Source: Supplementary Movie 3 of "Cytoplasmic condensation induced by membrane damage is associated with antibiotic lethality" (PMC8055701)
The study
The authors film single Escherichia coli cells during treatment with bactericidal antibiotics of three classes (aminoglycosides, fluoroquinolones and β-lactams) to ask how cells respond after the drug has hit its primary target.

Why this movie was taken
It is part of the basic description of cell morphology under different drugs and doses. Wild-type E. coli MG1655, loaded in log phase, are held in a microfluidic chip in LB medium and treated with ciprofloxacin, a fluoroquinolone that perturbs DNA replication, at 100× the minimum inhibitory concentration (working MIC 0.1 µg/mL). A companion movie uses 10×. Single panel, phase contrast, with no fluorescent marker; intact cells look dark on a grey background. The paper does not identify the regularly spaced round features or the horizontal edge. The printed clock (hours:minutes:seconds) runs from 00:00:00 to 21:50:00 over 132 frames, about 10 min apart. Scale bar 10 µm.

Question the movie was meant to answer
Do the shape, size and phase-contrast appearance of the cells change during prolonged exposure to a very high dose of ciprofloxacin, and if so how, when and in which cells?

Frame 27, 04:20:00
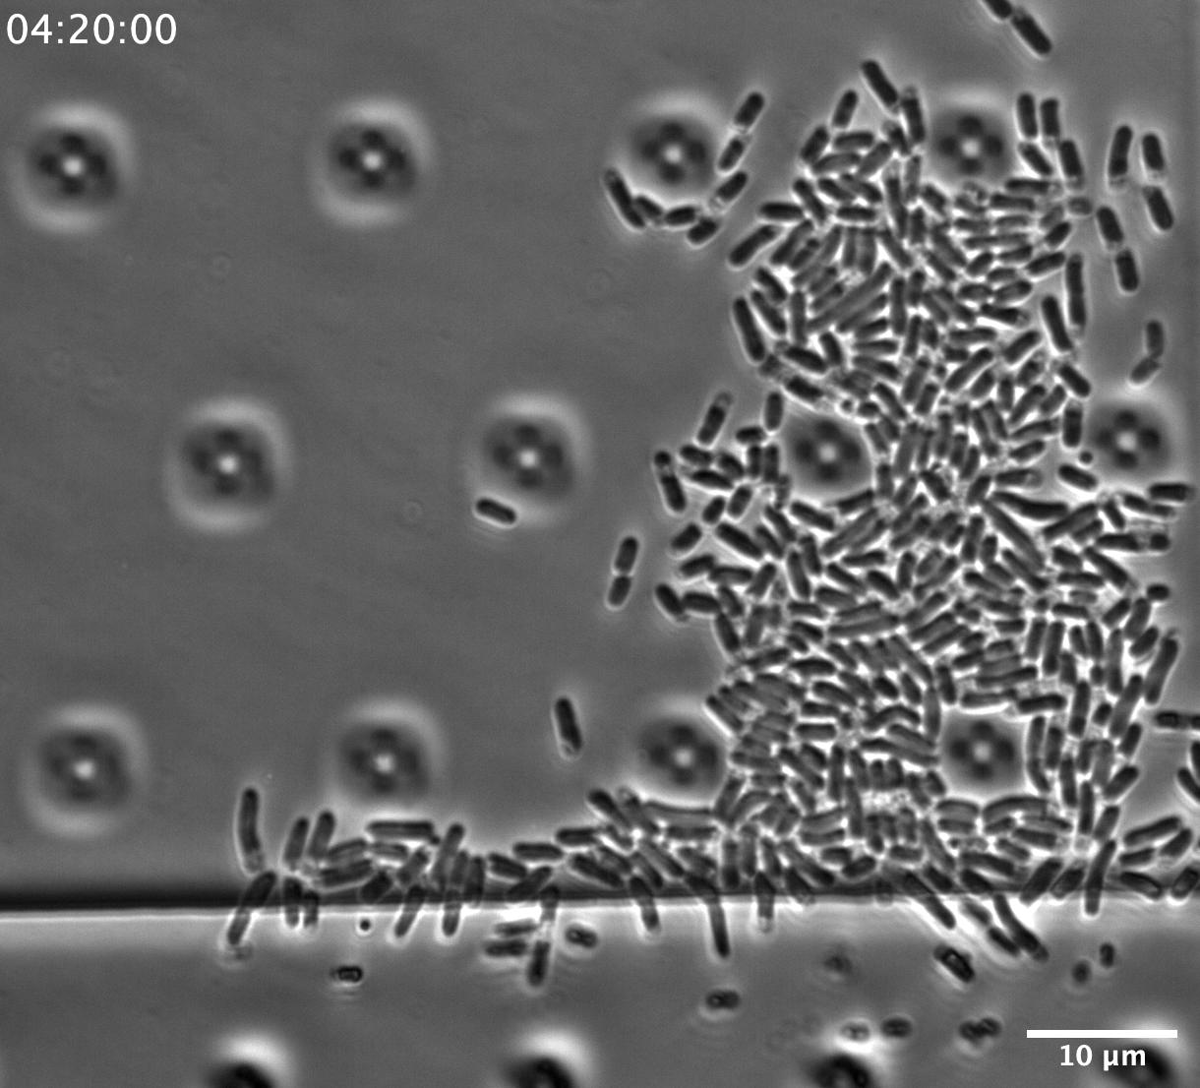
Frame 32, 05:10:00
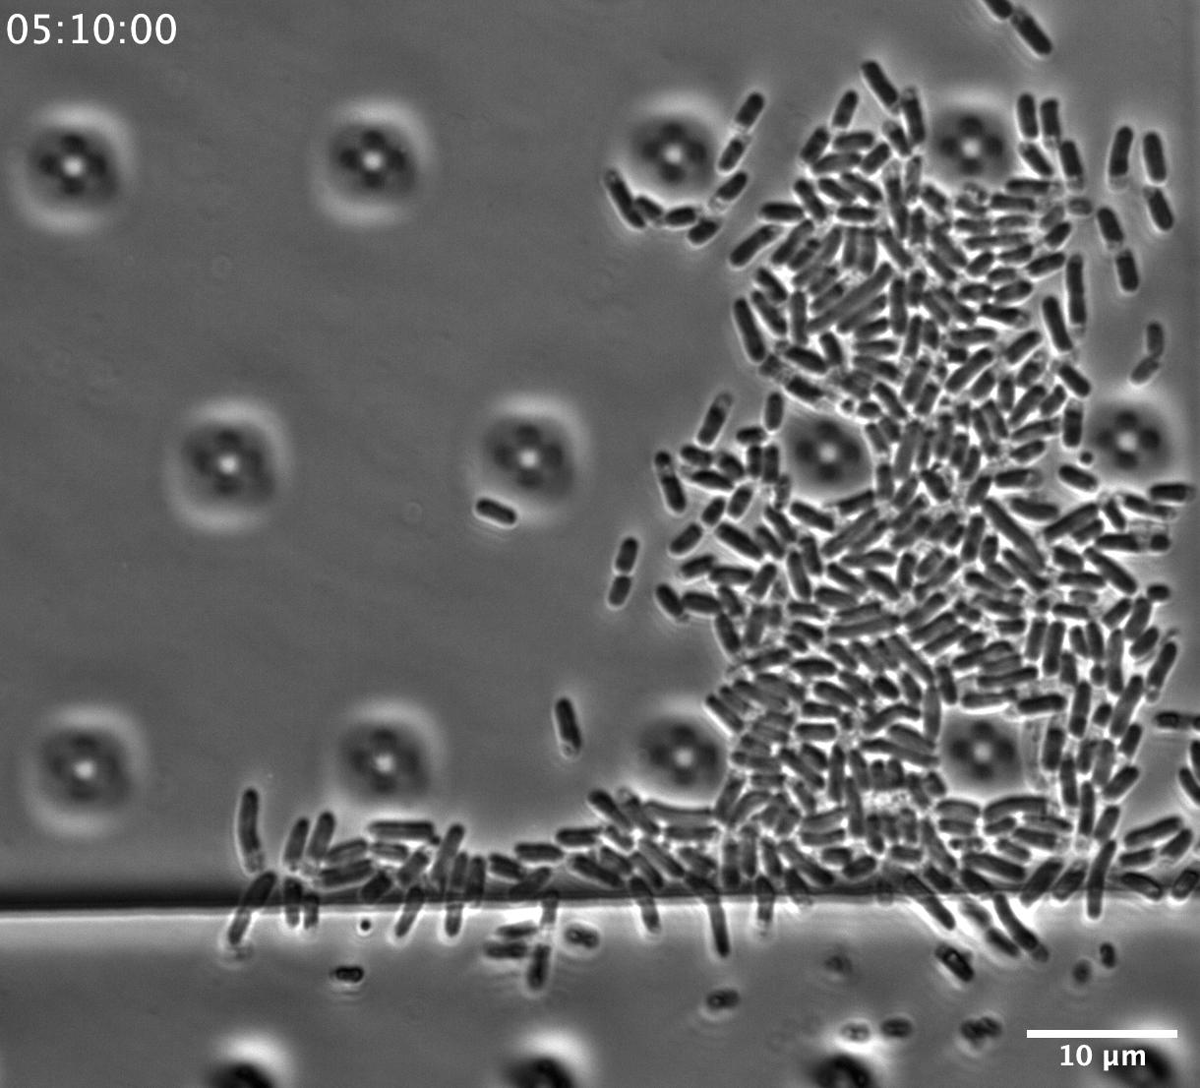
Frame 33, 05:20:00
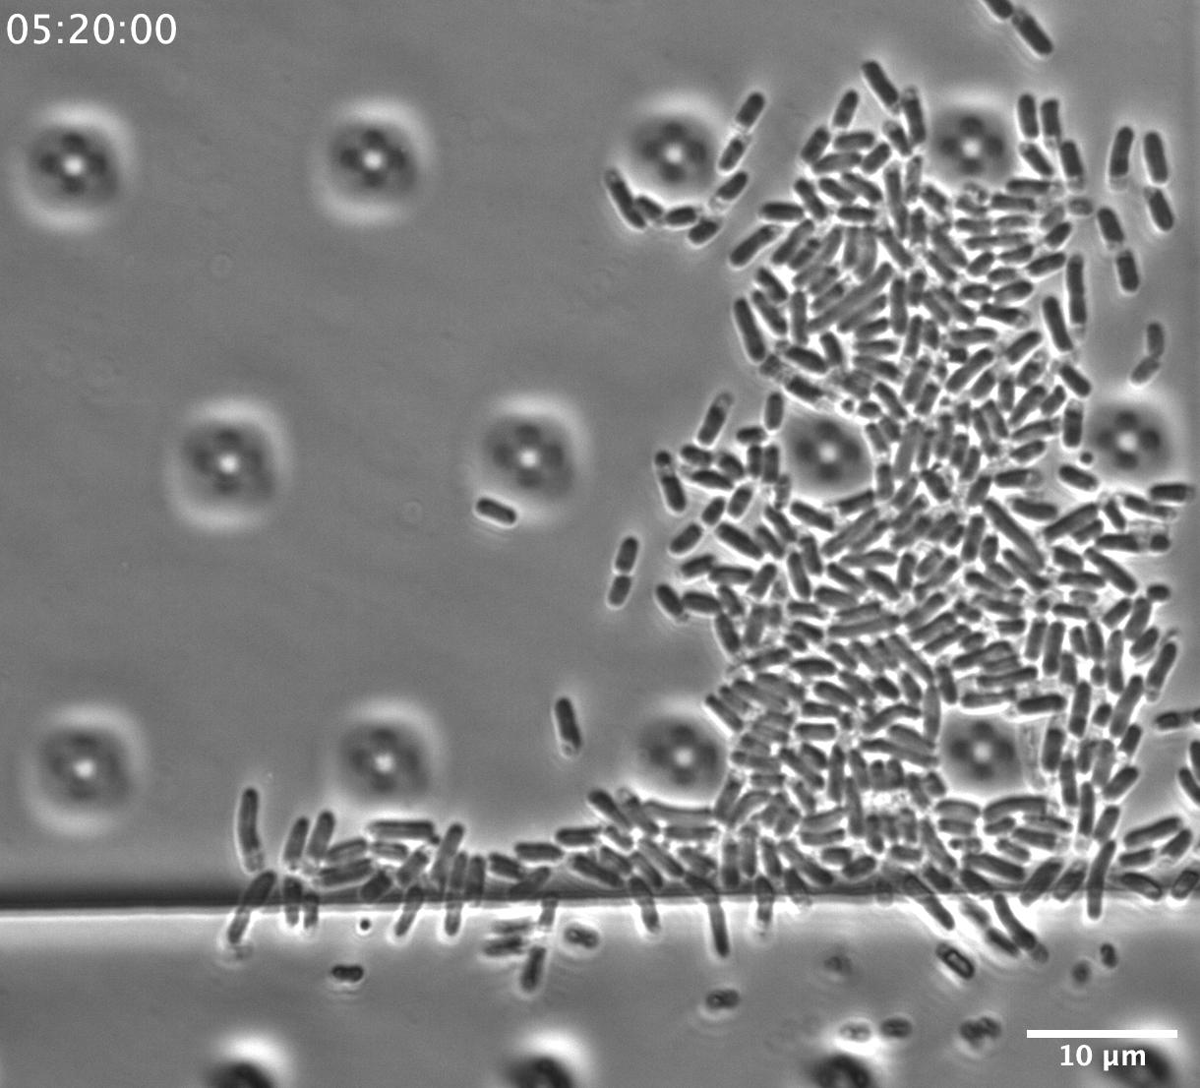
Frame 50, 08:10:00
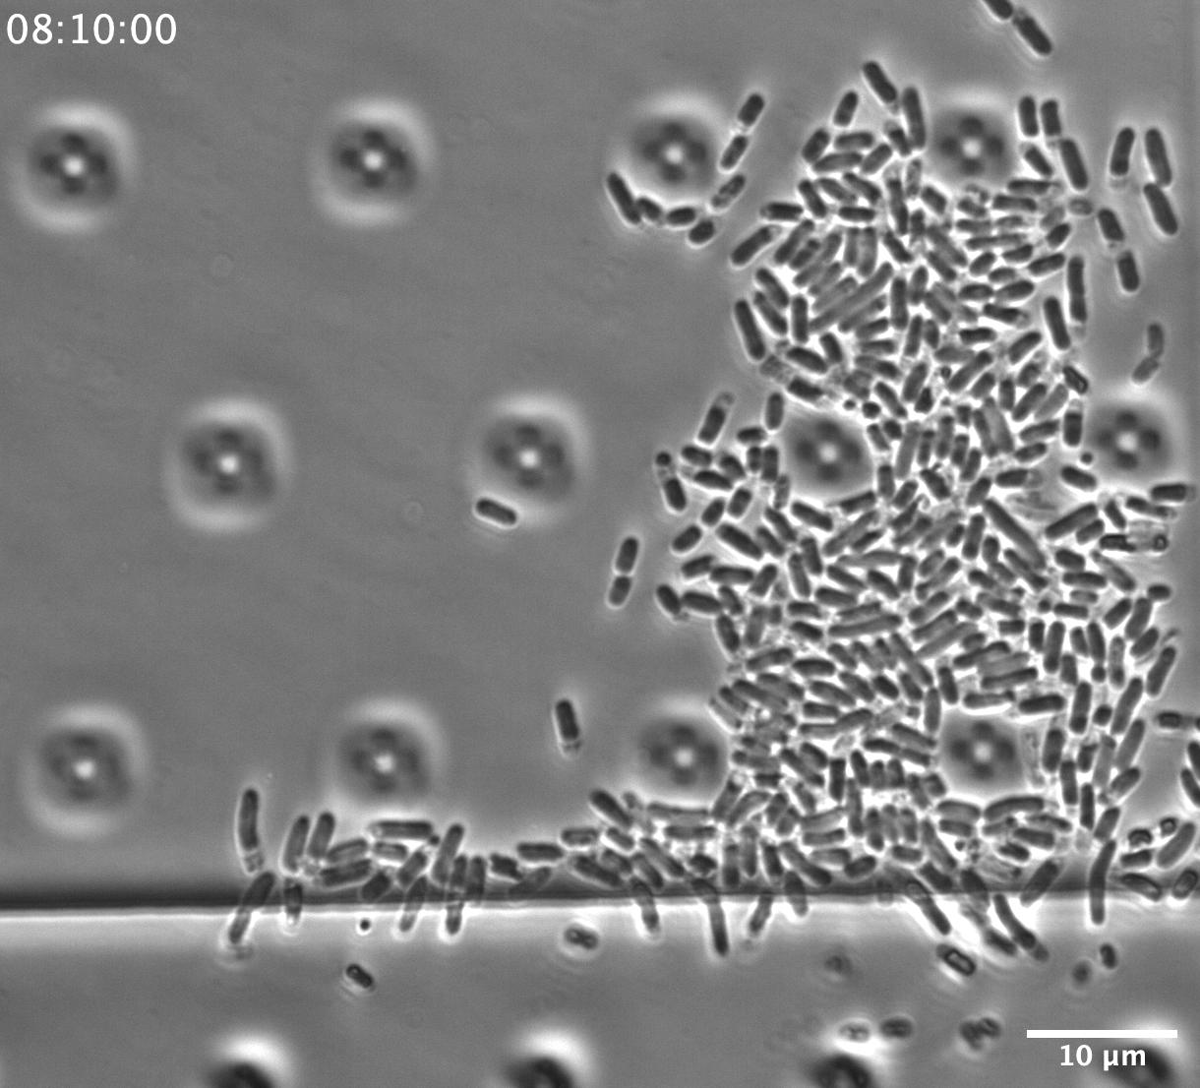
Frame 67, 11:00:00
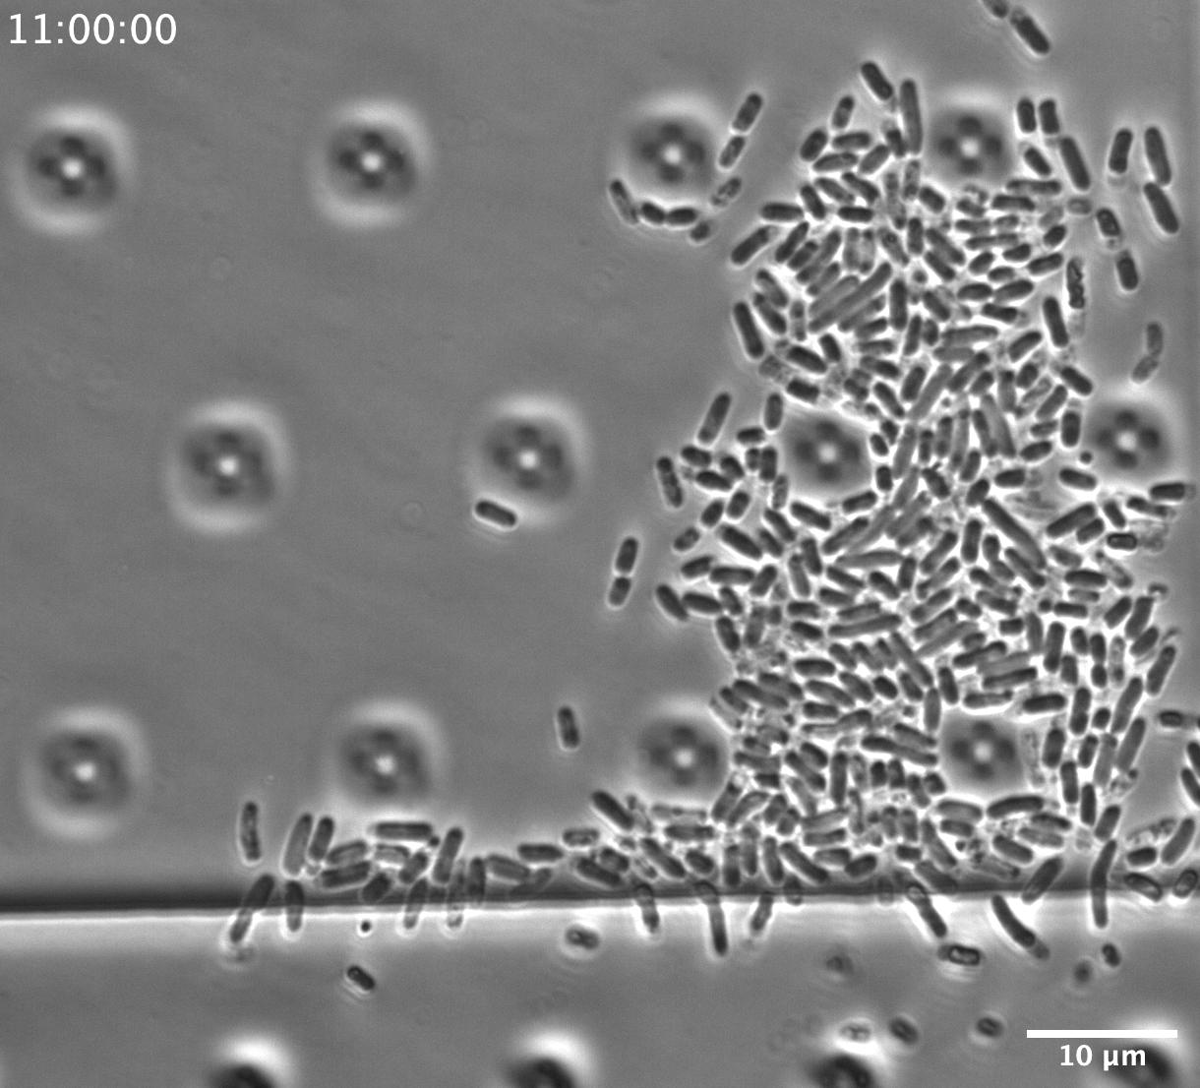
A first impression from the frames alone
Retracted cytoplasm refills the old cell outline, with divergent fates afterwards. Seen: pale zones fill again in some cells by 03:00 and in others at 06:50-08:10. The tip rod goes from about 2.2 µm to about 4.2 µm by 08:10, near its earlier length. Some refilled far-flank rods stay full to 21:50, whereas the rod at the round feature bursts by 05:10. Inference: refilling is water re-entry, but it may reflect either a membrane newly leaky to solutes or an active partial recovery of osmotic balance. The stable and the lethal outcomes may therefore be different processes that look alike.

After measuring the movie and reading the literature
Some shrunken antibiotic-treated bacteria refill their old outline
During unbroken exposure to a very high ciprofloxacin dose, some E. coli whose contents had pulled away from the cell ends filled their old outline again; in one movie, 9 of 32 such refills left cells that still looked smooth and full about 9-17 hours later, while many others soon fell apart.

Two things first. No dye, membrane marker, turgor test or washout exists for this movie, so the cause of refilling is untested. And the most interesting pattern, that a prior contraction predicts survival of the outline, was not significant in automated tests (p=0.07, 0.27 and 0.83).

E. coli held in ciprofloxacin at 100x MIC elongate for about an hour; then the cytoplasm pulls away from part of the cell, leaving a pale zone inside a persisting outline. The paper calls this condensation irreversible. The reader claimed that some cells later fill the pale zone again. They do: I reviewed 32 such events.

The clearest cells lie apart on the right flank. The far-lower rod measured 3.53 µm before condensing, 2.57 µm condensed, then 1.90 µm as it shrank further with a dark rim and pale core. One frame later it was 3.14 µm, and it settled near 3.8 µm. Two neighbours followed at f44-45 and f79-99, and the tip rod went from 2.0 to 3.9 µm. The largest jump, 1.2 µm in ten minutes, is about ten times earlier growth; one neighbour refilled only at growth-like speed. Drift and the brightness step at frame 33 do not explain this.

In 18 of 32 events the cytoplasm contracts further just before refilling. Nine of these 18 are smooth and full at the end, 9-17 h later. By unblinded eye 15/18 against 4/14 look intact about 20 frames on (p=0.003). The others often turn granular or fade, as if the inner membrane had burst. The curved rod refilled without contracting and was lost by 05:10, as reported.

The economical account, inferred, is passive: leaky membranes first lose solutes, then admit those of the medium while macromolecules stay in. Dark signal recovers in three rods, but four measured rods grow paler, so contents are not always kept. Active osmotic recovery is not excluded.

The nearest known result is in the source itself: brief reversal in about 10% of condensed cells after imposed hypoosmotic shock, and kanamycin length oscillations (Fig. 3d). Figs 1 and 3 and Supplementary Fig. 4 show no spontaneous refilling; Fig. 7 was read only as text. Its ciprofloxacin traces are at 10x and stop near three hours. Two rods in kanamycin Movie 1 show gaps closing and reopening; Movies 2 and 7 could not test it properly. Five searches found no match. What remains new is unprovoked, long-lasting refilling in a minority of cells of one movie.

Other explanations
1) Active partial recovery of osmotic balance (ion or solute uptake, membrane resealing), about 30%. For: smooth cells up to 17 h; one rod refills gradually over 3 h. Against: contraction worsens first; no later growth, though ciprofloxacin itself would hinder growth and division. Needs a potential dye and washout; untested.
2) Growth with new wall, about 5%. Against: fast phase about 10x the earlier growth rate in the far-lower rod, ending at the old length +0-10%, then a plateau. For: rod (1110,228) extends at about a growth-like rate and ends 9% longer; the far-lower and far-upper rods also end slightly longer. Wall labelling is needed.
3) Tilt, focus, drift or display step, under 5%. Against: background and round features steady, many separate times, neighbours unchanged. Small end movements within touching cells cannot be excluded.
4) Inner-membrane rupture mistaken for refilling: likely in the subset such as (668,472), (721,404), (1155,350), which become granular or pale within 1-8 frames; unlikely for the 9 smooth to the end.
5) Local osmolarity change: unlikely, since refills are scattered f17-f121 while neighbours stay condensed.

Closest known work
Nearest: PMC8055701 (the source; opened by keyword and figures). Same organism, drug and condensation; it reports reversal in about 10% of condensed cells, but only after imposed hypoosmotic shock and for minutes, plus kanamycin length oscillations. What is left as new: refilling with no imposed shock, at constant drug, staying full 9-17 h in 9 of 32 events here, often after a further contraction.
PMC9927147 (opened by keyword): single-cell ciprofloxacin killing up to 25x MIC; high dose kills by membrane disruption rather than lysis. Fits a passive-permeability reading; the passages seen describe no condensation-then-refilling.
PMC6338858, PMC5509375 (LL-37 on E. coli; abstracts only): membrane permeabilised, growth never recovers (first paper); no refilling in the openings.
PMC4844282 (plant plasmolysis and deplasmolysis; abstract only): same physical class, different organism, imposed osmotic change.
Five searches; absence of a match is weak evidence.

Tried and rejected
Fixed-outline fate measurement: no difference, p=0.83; masks lost cells that moved. Tracked fate: p=0.07 for dark signal, 0.27 by threshold, 0.32 for depth, texture uninformative because broken cells are segmented into small pieces. It also disagrees with the eye both ways: tip, (887,556) and (938,385) fall below threshold yet look intact; (571,738) scores 0.90 yet looks failed. The automated set has 29 events, not 32: curved, (884,522) and (1049,131) were left out of tracking; (1049,131) had only 11 frames left. Tip-rod segmentation after f54 and far-upper after f45 discarded as cut by shading or contact. Glutathione-movie detection picked up growth. A larger kanamycin strip analysis ran out of memory. Early detector hits (f12-16) were mostly retraction or movement and were not counted.

